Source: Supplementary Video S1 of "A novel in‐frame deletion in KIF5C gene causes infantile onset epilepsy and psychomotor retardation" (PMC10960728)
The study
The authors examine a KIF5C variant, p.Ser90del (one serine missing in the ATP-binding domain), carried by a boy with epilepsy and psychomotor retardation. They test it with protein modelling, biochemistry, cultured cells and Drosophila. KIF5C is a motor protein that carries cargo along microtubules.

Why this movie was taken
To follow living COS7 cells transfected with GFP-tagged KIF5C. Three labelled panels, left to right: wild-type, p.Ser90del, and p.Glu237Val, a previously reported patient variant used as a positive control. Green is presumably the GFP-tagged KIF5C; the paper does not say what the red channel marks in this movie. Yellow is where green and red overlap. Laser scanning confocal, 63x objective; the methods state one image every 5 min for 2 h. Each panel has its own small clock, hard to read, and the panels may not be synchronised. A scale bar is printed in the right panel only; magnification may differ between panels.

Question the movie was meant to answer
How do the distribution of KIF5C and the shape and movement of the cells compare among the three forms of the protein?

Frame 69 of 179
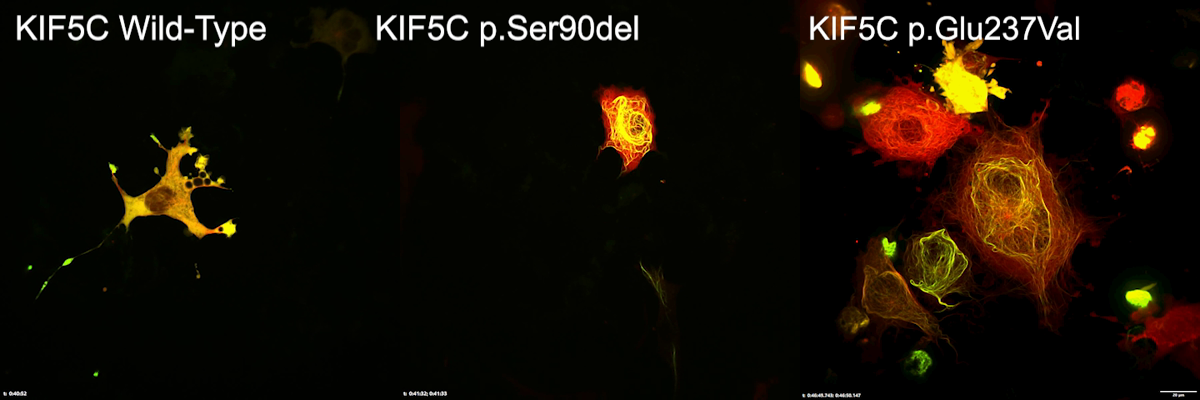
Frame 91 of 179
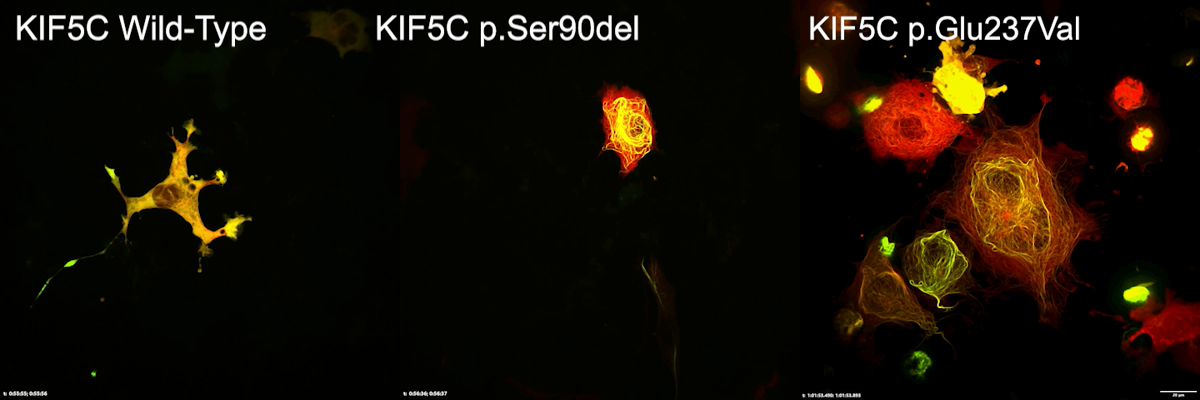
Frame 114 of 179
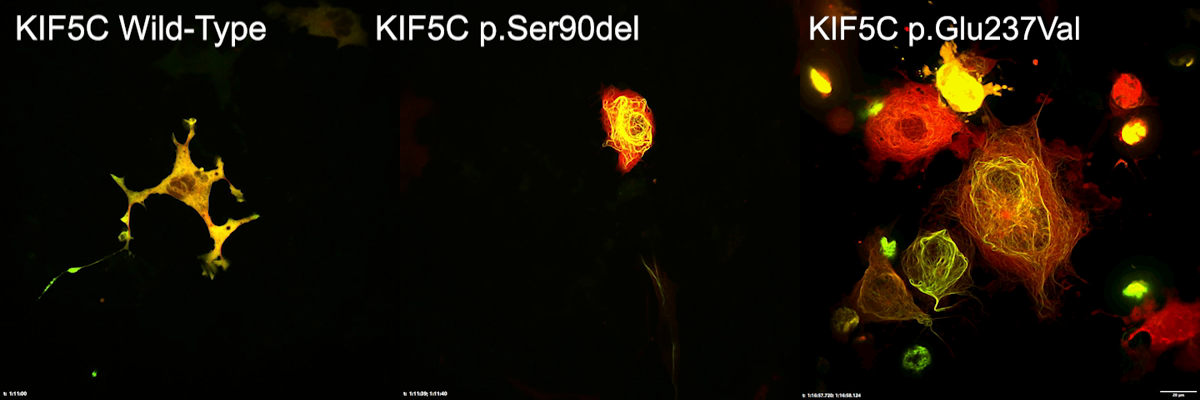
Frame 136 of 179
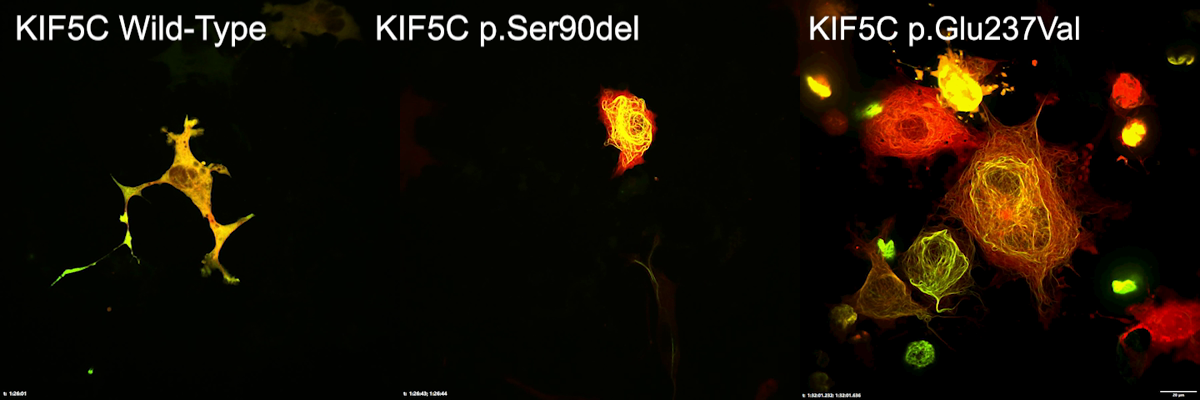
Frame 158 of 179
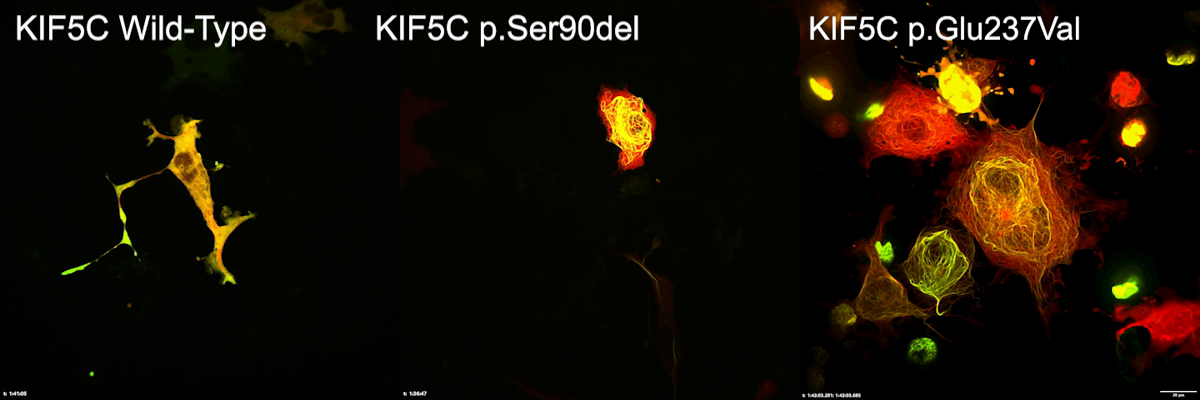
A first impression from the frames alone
The trailing part becomes progressively richer in KIF5C than in the second marker as its neck thins. At frames 65 to 80 the rear of the cell body has nearly the same KIF5C-to-marker balance as the rest. As the nucleus moves away and a thin bridge forms (frames 100 to 175), the stranded wedge and nodes shift toward KIF5C while the bridge stays relatively richer in the second marker. The strongest relative KIF5C enrichment is therefore in the rear of the moving cell, although active edges are also enriched. Plus-end-directed stepping with poor return through a narrow neck could act as a one-way trap (inference). Alternatives are a soluble motor filling swellings while a filament-bound marker stays in the neck, or clipping of the display.

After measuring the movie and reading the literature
Motor-rich cell tail beyond a filament-rich neck
In one migrating cell the stranded tail becomes richer in the KIF5C motor relative to a second label while its neck becomes poorer, but the far tail and most other cell tips were already motor-rich before the neck formed, so trapping behind the neck is not shown.

The tests that would settle cause are missing: no volume control, an unnamed red label, no photoactivation. What follows is one cell.

Seen. A wild-type COS7 cell leaves a rear wedge, beads and a long process joined by a thinning bridge. Body green/red stays near 0.7 in all 23 images. The wedge goes 0.81, 0.78, 1.00 and back to 0.91; the bridge falls from 0.80 to about 0.53; neither is clipped. Nodes reach 1.06-1.25. So the shift is real, but in the wedge it is not steadily progressive. For the whole rear the ratio rises from 0.98 to 1.14 between images 99 and 173 and stays up; the end value holds under every threshold and cut tried.

Against a trap. The distal process was already at 1.4 in the first image and about 1.6 before the bridge existed, then did not rise. Rear green rises from 79 to 98, then falls to 86 while the neck is thinnest. Over images 99-173 green gains about 9% and red loses about 8%. Before any neck, tips away from the rear were already richer in motor than their own shafts in 49 of 57 measurements, and a second wild-type cell had a motor-rich tail (about 1.3-1.4 v 0.6) with no stranded wedge. Ratio increases outward in 7 of 7 images profiled.

Against my own reading. The rear gain persists, so simple redistribution is not enough. Width does not predict the ratio consistently. Seventeen of 203 tips are not richer than their shaft, rear tips are richer than others (1.08 v 0.91), and the front lamella is only weakly enriched. Saturated nodes may hide green.

Inferred. The red label is probably on microtubules (filamentous in the Glu237Val panel). A thin neck is then mostly filament and looks red, swellings hold soluble motor and look green, and kinesin-1's standing enrichment towards tips adds to this. Loss of red from the rear may contribute. I put the two-part reading at 65%, a trap at 10%.

Paper. Fig 4B's arrows mark these same nodes as KIF5C aggregation 'near pseudopodia'; neither the trailing position nor the ratio is discussed. Fig 5 does not show a tail. Figs S1/S2 images could not be opened. Outward kinesin-1 enrichment against a volume marker is published, as is KIF5C tip accumulation. What remains is a single-cell time course with a small extra change as the neck forms.

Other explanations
1. One-way trap at the neck (~10%). For: wedge and nodes rise as bridge thins; rear G/R gain is kept; clipping may hide green. Against: rear green falls 98 to 86 and wedge 1.00 to 0.91 with the neck at its thinnest; distal process does not rise; enrichment precedes the neck.
2. Red label lost or withdrawn from the rear while motor stays (~15%). For: rear red 88 to 75 from image 136 to 173, 82 to 75 from 99; about half of the late G/R gain. Against: bridge and shafts stay red-rich; red in the mid nodes holds at about 35.
3. Clipping, display offset or bleaching as main cause (~5%). For: saturated nodes, unknown processing. Against: unsaturated pixels agree, body flat, dim bridge goes red while dim distal parts are green.
4. Motor-rich distal cytoplasm moving back into the nodes (~5%). For: process shortens as nodes grow. Against: distal green rises 19 to 26, but flow itself was not tracked.

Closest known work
PMC3786890 (passages opened): kinesin-1 rises towards tips of CAD-cell neurites and hippocampal neuron processes, read against EGFP volume, explained by plus-end transport plus diffusive return. Same: outward enrichment. Differs: endogenous KHC, fixed neuronal cells, proper volume control, no neck forming over time. 
PMC4791394 (passages opened): KIF5C(1-560) almost entirely at neurite tips; carries peroxisomes to the periphery in COS-7. Differs: truncated motor, no migrating tail. 
PMC4893161 (listing only, a check, not opened): kinesin-1 accumulates in the nascent axon. 
Left as new: only a time course in one COS7 tail, with a modest extra G/R gain as a neck forms. Searches on kinesin in migrating-cell tails listed no such KIF5C result; weak evidence of absence.

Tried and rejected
Display drift and clipping as sole cause. Local width as sole predictor: failed. Rear totals under 3 thresholds and 3 cut positions: G/R gain robust, lasting green gain small. My first reading of 'redistribution only' is withdrawn; a small net change remains. 'All tips are green' narrowed to 186 of 203. An earlier tip count (198 of 203 above core) is set aside because its core included the red-looking nucleus. One S2 tip box contained label text and was ignored.

